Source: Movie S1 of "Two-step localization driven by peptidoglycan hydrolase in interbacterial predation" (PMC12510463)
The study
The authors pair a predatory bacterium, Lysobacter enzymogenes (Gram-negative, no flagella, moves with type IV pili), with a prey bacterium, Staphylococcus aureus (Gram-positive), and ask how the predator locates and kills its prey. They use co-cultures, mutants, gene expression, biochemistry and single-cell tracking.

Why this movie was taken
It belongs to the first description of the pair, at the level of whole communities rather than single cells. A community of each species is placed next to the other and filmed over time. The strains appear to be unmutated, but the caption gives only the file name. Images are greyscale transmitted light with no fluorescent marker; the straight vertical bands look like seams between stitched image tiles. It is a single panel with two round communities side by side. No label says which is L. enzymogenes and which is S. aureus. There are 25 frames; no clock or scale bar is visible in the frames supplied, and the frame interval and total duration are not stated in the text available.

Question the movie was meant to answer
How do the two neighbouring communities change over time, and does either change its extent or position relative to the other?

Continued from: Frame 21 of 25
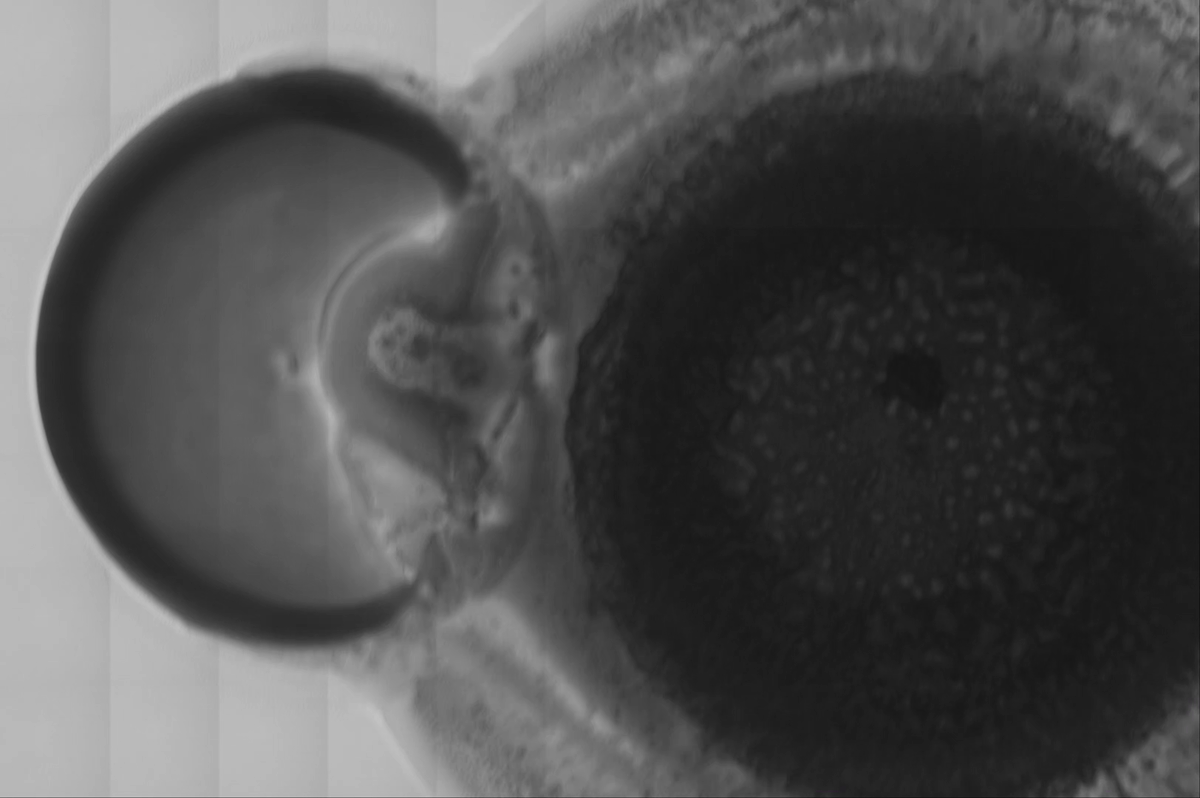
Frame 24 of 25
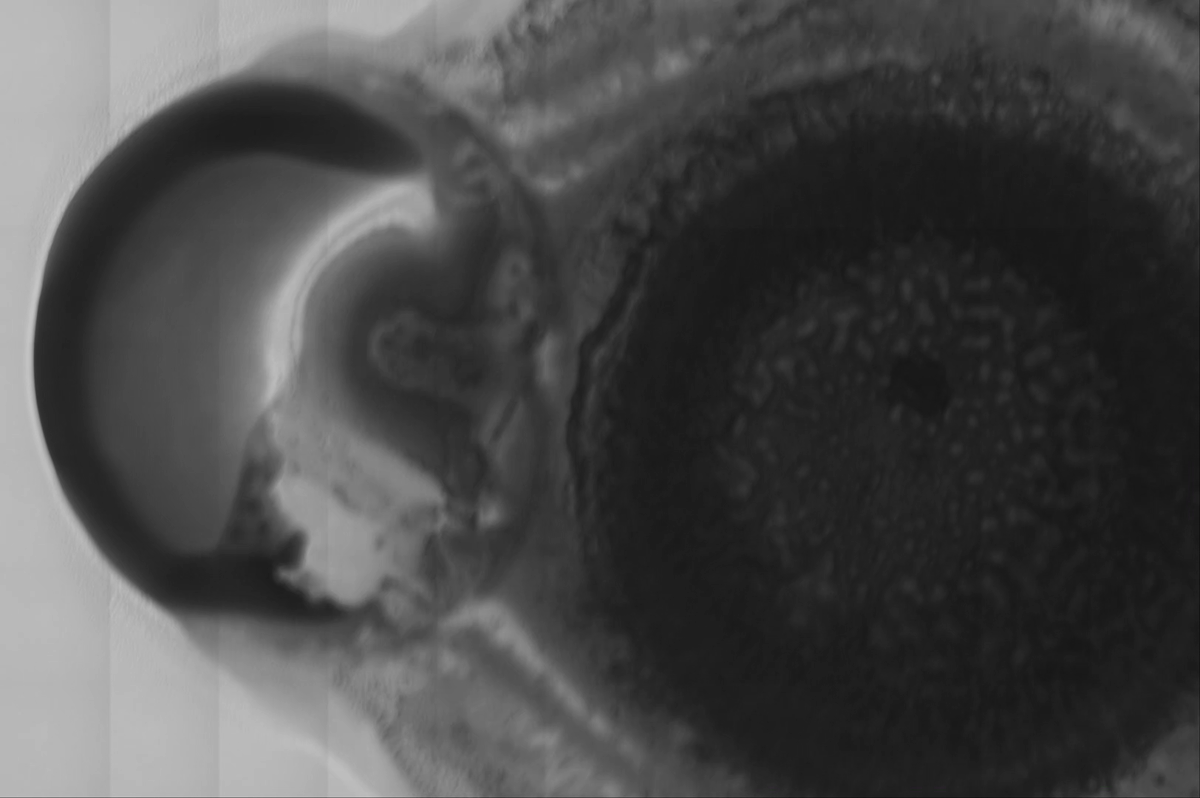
The *S. aureus* layer is losing ground in depth as well as breadth: the wound edge speeds up again, passes the central spotting mark and now lies slightly beyond halfway. This weakens my frame 18 idea that lytic products were running out.

Two kinds of front appear. Along one flank, the prey breaks into coarse dark clumps bordering a ragged patch nearly as pale as bare agar, suggesting almost complete removal. Elsewhere the front stays smooth, with a widening bright band that may be thinned prey or light refracted by its sloping edge. Behind it the shelf darkens, perhaps because *L. enzymogenes* multiplies on released nutrients.

The predator sheet now follows both outer flanks of the prey roughly two to three times as far as it advances over nearby bare agar, with the grainy fringe still ahead of it. This strengthens the hint of prey-biased spreading, although capillarity along the prey's edge could also guide it. Both flanks are now being eaten from outside: where the sheet covers them, the prey's thick margin has receded by about 3% of the community's width. The predator's dense body keeps its extent, but its outer zone becomes paler and meshlike, perhaps as cells leave or the layer thins. The prey's far margin stays thick.

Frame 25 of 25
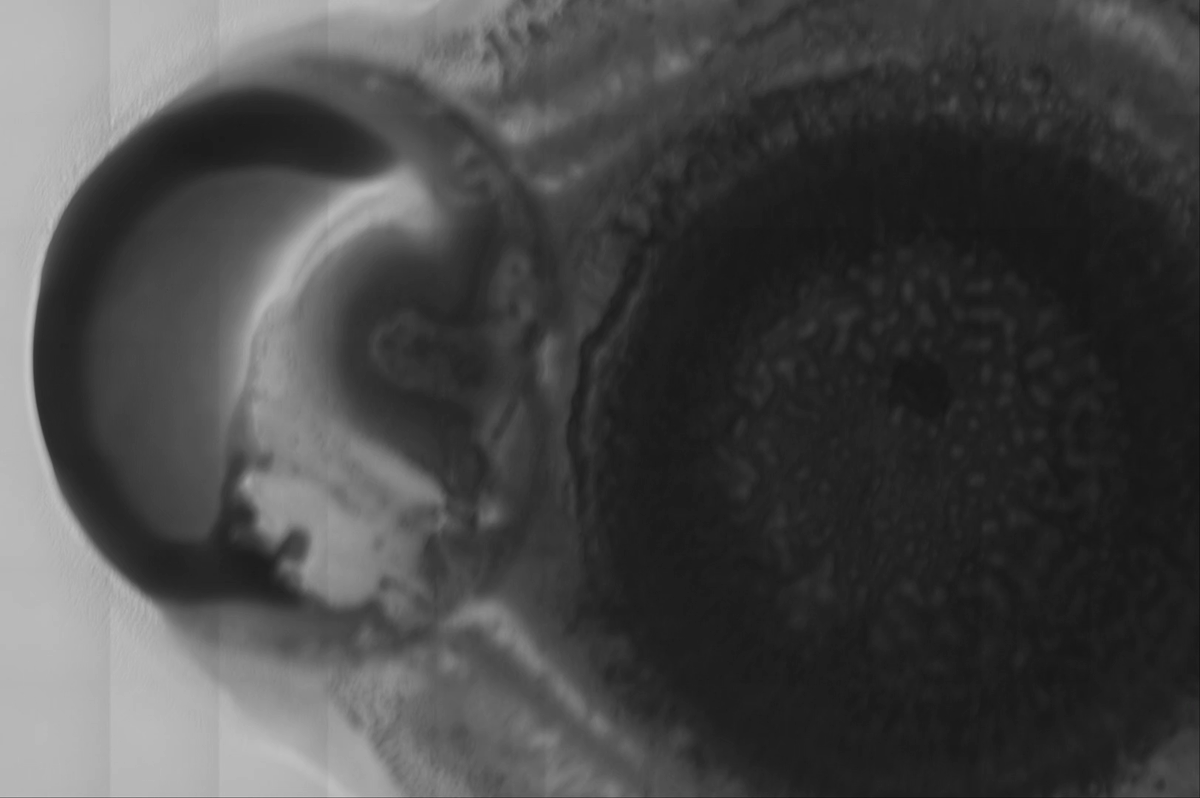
The *S. aureus* community is still being consumed when the movie ends, with no sign that killing has stalled. The wound edge again moves deeper, to about three-fifths of the way across, in its largest step since frame 16. Both thick shoulders shorten, and the clumped border narrows as the pale patch cuts farther into the prey. The pale, grainy zone also spreads along the front, replacing part of the smooth bright band. The two kinds of front in my frame 24 note are therefore probably successive stages: the layer first thins, then breaks into residue. The front of the dark shelf pales too, so at least that part was probably partly digested prey rather than a growing predator layer.

The *L. enzymogenes* sheet creeps farther around both flanks, where the prey's thick margin continues to recede from outside. In this step it gains about as much on nearby bare agar, so the sheet itself adds nothing to the case for attraction. The sparse grainy fringe does run on along the prey's edge, now more than three-quarters of the way round one flank to the far side, a bias that capillarity could still explain. The predator's dense body is unchanged, and the prey's far margin survives, so killing remains local and incomplete.

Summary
A surface-spreading predator reaches and progressively destroys a non-motile prey community. I infer from behaviour that the spreading community is *L. enzymogenes* and the sharp-edged one *S. aureus*. From frame 2, the predator sends a thin grainy fringe outward equally on all sides, as type IV pilus crawling would produce, while growth fills in behind. The cocci pile into a thick margin that creeps outward everywhere except where it faces the predator. The fringe reaches that edge at frame 6, and a small pale break opens in the same frame, becoming a ragged notch by frame 9. A second, thicker sheet touches the prey at frame 10 and moves into the damaged zone. From frames 12 to 25, clearing passes inward from the contact side, slowing around frames 17–22 and then speeding up, to about three-fifths of the prey's width at its deepest. The layer apparently thins, then breaks into residue, fitting secreted lytic enzymes or antimicrobials acting with invading cells. Fringe and sheet also creep around both flanks, where the prey's margin recedes from outside, but the far margin survives. No clock gives real times.

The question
The movie answers this clearly for extent and position, given the inferred identities. The predator expands across the gap (fringe in frames 2–6, thicker sheet by frame 10) and occupies prey ground (from about frame 11). The prey first grows slightly outward on its free sides, then loses area from the contact side (frames 6–25) and later from both flanks (from about frame 21), while its far margin remains.

It only partly addresses how the predator locates prey. Early spreading is equal all round, and only from frame 19 does spreading look biased along the prey's flanks. It cannot show whether killing needs contact, whether pili drive the spreading, or whether the predator feeds on the prey. No single-species controls are shown.

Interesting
1. The prey's facing edge stops advancing from about frame 2, while the fringe is still crossing the gap, yet visible damage starts only at frame 6, when the fringe arrives. Restraint may thus act at a distance while lysis needs close range, but nutrient competition could explain the first part. Confidence: high for the timing, low for the cause. Test: place prey beside prey, beside a secretion mutant, and behind a cell-impermeable membrane, with a viability dye.

2. Prey clearance looks staged and incomplete: a smooth band thins and breaks into clumps, while dark islands persist in the wound for many frames. These could be surviving cocci, debris or predator clusters. Confidence: high for persistence, low for identity. Test: label each species, then plate and retest any surviving cocci for resistance.

3. From frame 19 a grainy fringe hugs the prey's outer edge ahead of the predator's sheet, and in frames 21–24 the sheet follows the flanks roughly two to three times as far as it moves over nearby bare agar; in the last step the two are similar. This could reflect attraction, feeding on released nutrients or capillarity along the edge. Confidence: moderate for the bias, low for attraction. Test: compare live prey, dead prey and an inert bead ridge, with pilus mutants.

